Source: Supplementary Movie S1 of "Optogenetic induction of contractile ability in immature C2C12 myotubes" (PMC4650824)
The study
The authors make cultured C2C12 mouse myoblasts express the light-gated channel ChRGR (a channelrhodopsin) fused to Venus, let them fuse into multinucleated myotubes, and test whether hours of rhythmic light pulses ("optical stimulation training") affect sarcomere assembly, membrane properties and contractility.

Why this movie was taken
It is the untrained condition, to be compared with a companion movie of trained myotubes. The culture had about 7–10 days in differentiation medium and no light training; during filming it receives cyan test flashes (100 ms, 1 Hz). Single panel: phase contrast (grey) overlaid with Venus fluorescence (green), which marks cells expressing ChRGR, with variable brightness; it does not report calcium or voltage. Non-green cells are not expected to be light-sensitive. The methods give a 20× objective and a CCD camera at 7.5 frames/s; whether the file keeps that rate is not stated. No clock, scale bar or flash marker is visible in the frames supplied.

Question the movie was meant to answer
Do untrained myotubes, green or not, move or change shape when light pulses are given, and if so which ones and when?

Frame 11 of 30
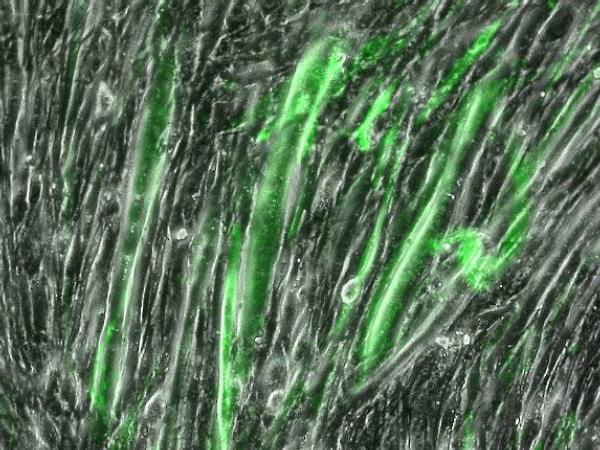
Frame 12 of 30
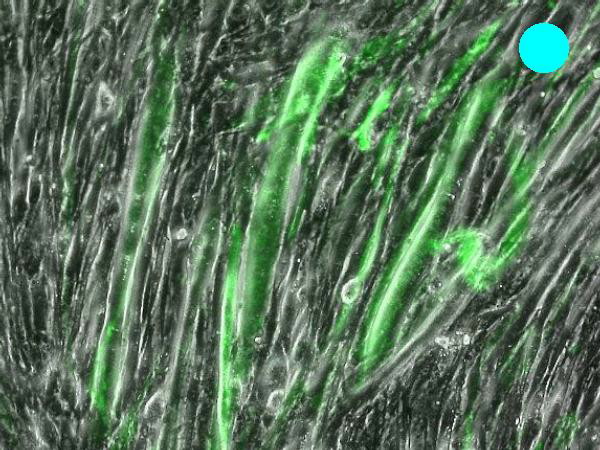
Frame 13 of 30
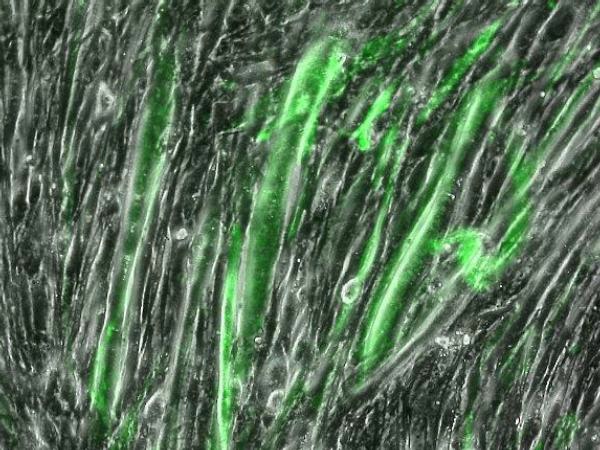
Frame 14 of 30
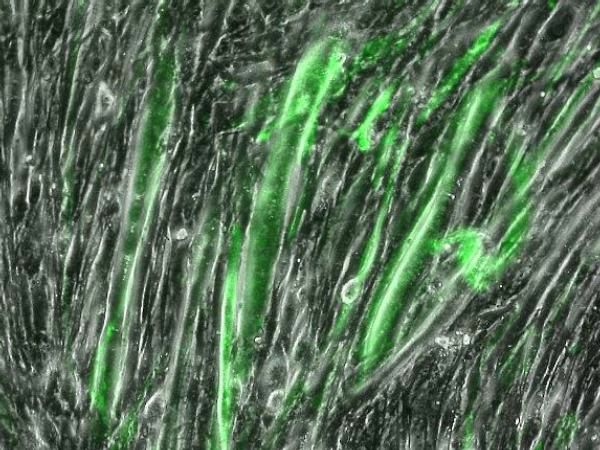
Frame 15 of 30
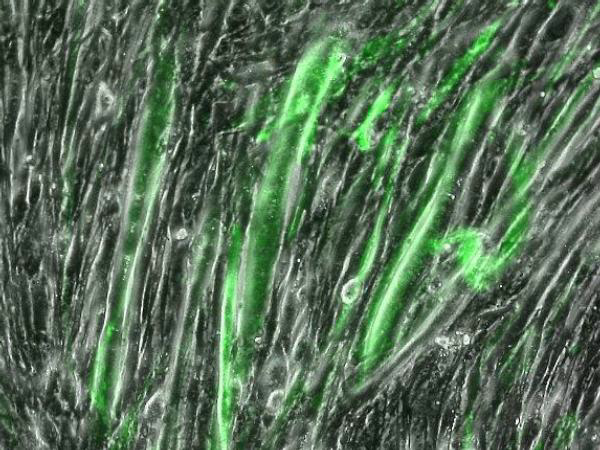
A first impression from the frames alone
Untrained ChRGR myotubes that look inert give a tiny light-locked twitch, twice. By eye nothing moves in the contact sheets. Displacement measured in the notes rises after each flash, peaks in frames 13-14 and 20-21 when the light is already off, and is largely reversed by frames 18 and 25. The same segments move in the same directions both times, with about 1% widening of the straight tube. Movement is absent before the first flash and in the later dark period. A single stimulus artefact would be unlikely to outlast the light and then reverse. Inference: light-to-force coupling already works weakly without training, so training could amplify an existing response rather than create one. A visual score of 'not contracting' would miss this. Only two flashes and one field support it.

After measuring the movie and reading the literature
"Unresponsive" untrained muscle cells twitch faintly to light
In the movie the authors cite as showing that untrained light-sensitive muscle cells do not respond, 3 of 14 green structures (4 with one doubtful case) twitch reversibly by under about half a pixel after each of two light flashes, roughly six times less than in the movie of trained cells.

Not tested, and not testable here: whether channel and myosin cause the motion. There are no channel-free or myosin-blocked cells, and only two flashes in one field.

Movie S1 is the untrained control of a study claiming that hours of light pulses give C2C12 myotubes the ability to contract. By eye nothing moves. Tracking shows that 3 of 14 green structures do, and perhaps a fourth.

Before the first flash tissue is still to about 0.01 px. After each flash, at frames 12 and 19, responding pixels shift by about 0.24 px, peak in frame 13 or 20-21, and are largely back by frames 18 and 25. Directions learned at the first flash predict the second: 0.11-0.14 px at the responding sites, against at most 0.018 px there in flash-free frames; four still green structures and an empty area give 0.021 px or less. Injected shifts are recovered, brightness is normal at the peak, and a second tracker agrees in timing with smaller amplitude. Slow drift exists in the broad and straight tubes but does not rise and reverse with the flash.

The motion resembles muscle contraction. The weak tube shortens by about 0.6% toward its own middle, and the straight tube's end widens by about 1%. Motion sits on Venus more than shifted maps predict (p = 0.004). Against this, the largest response is in a dim tube and most bright structures are still, so Venus intensity does not predict response.

Trained cells in S2 show a similar rise and relaxation with a 99th-percentile displacement of 1.35 px against 0.22 px, a lower bound because large shifts read low. That is one field against one field. It fits amplification by training but cannot show it, as no tube was followed.

The paper half-reports this. Its text calls controls "unresponsive" and cites this movie, yet it counts 9.9% (0-21%) of untrained green tubes as contractile and marks one faint contraction in Fig. 5A. My 21% agrees with that plot. The authors scored by image subtraction, and one subtraction of S1 does give faint streaks, so the claim that their score would miss these is only partly fair. Untrained primary optogenetic myotubes contract, as do untrained C2C12 under electric pulses.

What remains new is narrow: the movie offered as negative control contains three clear responders with a measurable, graded twitch. Following the same tubes before and after training, with channel-free cells, would settle the rest.

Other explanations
1. Flash leakage or brightness artefact (under 0.02 for post-flash motion): brightness is normal when motion peaks. Motion inside frames 12 and 19 is less safe.
2. Stage, focus or shutter vibration (under 0.02): drift about 0.01 px, neighbours still, opposite directions within one tube.
3. Intrinsic light or heat response without the channel (about 0.08): still non-green areas argue against it; the dim tube with the largest response and the still bright tubes weaken that argument. Cannot be excluded here.
4. Passive drag (about 0.1 for the lower broad-tube segment and the left-end flank; low for the weak tube, which converges on itself).
5. Spontaneous contraction coinciding with flashes (under 0.03): none in frames 1-10 or 26-30, yet after both flashes.
6. Slow drift mistaken for twitch (under 0.05 for the three clear tubes): real in this movie but does not reverse after both flashes.
7. Some training by earlier light, such as Venus imaging: cannot be tested.

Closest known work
Nearest: PMC4650824 (source, opened): same cells and flash; about 10% untrained responders and one faint example, but cites this movie as unresponsive. Left as new: this movie's 3-4 responders, with sub-pixel amplitude and time course.
PMC10427763 (opened, passages): ChR2-Venus primary mouse myotubes; velocimetry shows untrained tubes contracting to blue light and trained ones faster. Same: untrained optogenetic tubes contract, graded measure. Differs: primary cells; it cites the source paper for C2C12 not contracting under standard culture.
PMC3534077 (opened, passages): untrained day-5 C2C12 contract at once to 1 Hz electric pulses, about 80% of them. Differs: electrical, visible.
PMC10640616 (opened, passages): C2C12 contraction by light through a non-genetic phototransducer, feature tracking.
PMC5593883 (opened, passages): light-evoked calcium in ChR2 C2C12 myotubes.
PMC4475236 (search result only): light-evoked force in ChR2 muscle.

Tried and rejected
My earlier suggestion that responders exceed the paper's control range was dropped after counting. Global drift as cause: about 0.01 px. Apparent 3 px shifts in frames 12 and 19 are the cyan disc. Site (543,149) is drift; (383,314) disagrees between flashes. First second-tracker failed on a library argument, replaced by a correlation search that reads smaller amplitudes. Venus brightness as predictor of motion: fails, most bright structures are still. S2: the same rule flags 5 or 6 of 8 green structures, but 44399 of 102302 moving pixels lie on low Venus, so drag is widespread and S2 was not used for Venus specificity. Green structures were outlined by hand and not blind; fragments count in the 14, so the fraction of true myotubes is uncertain.

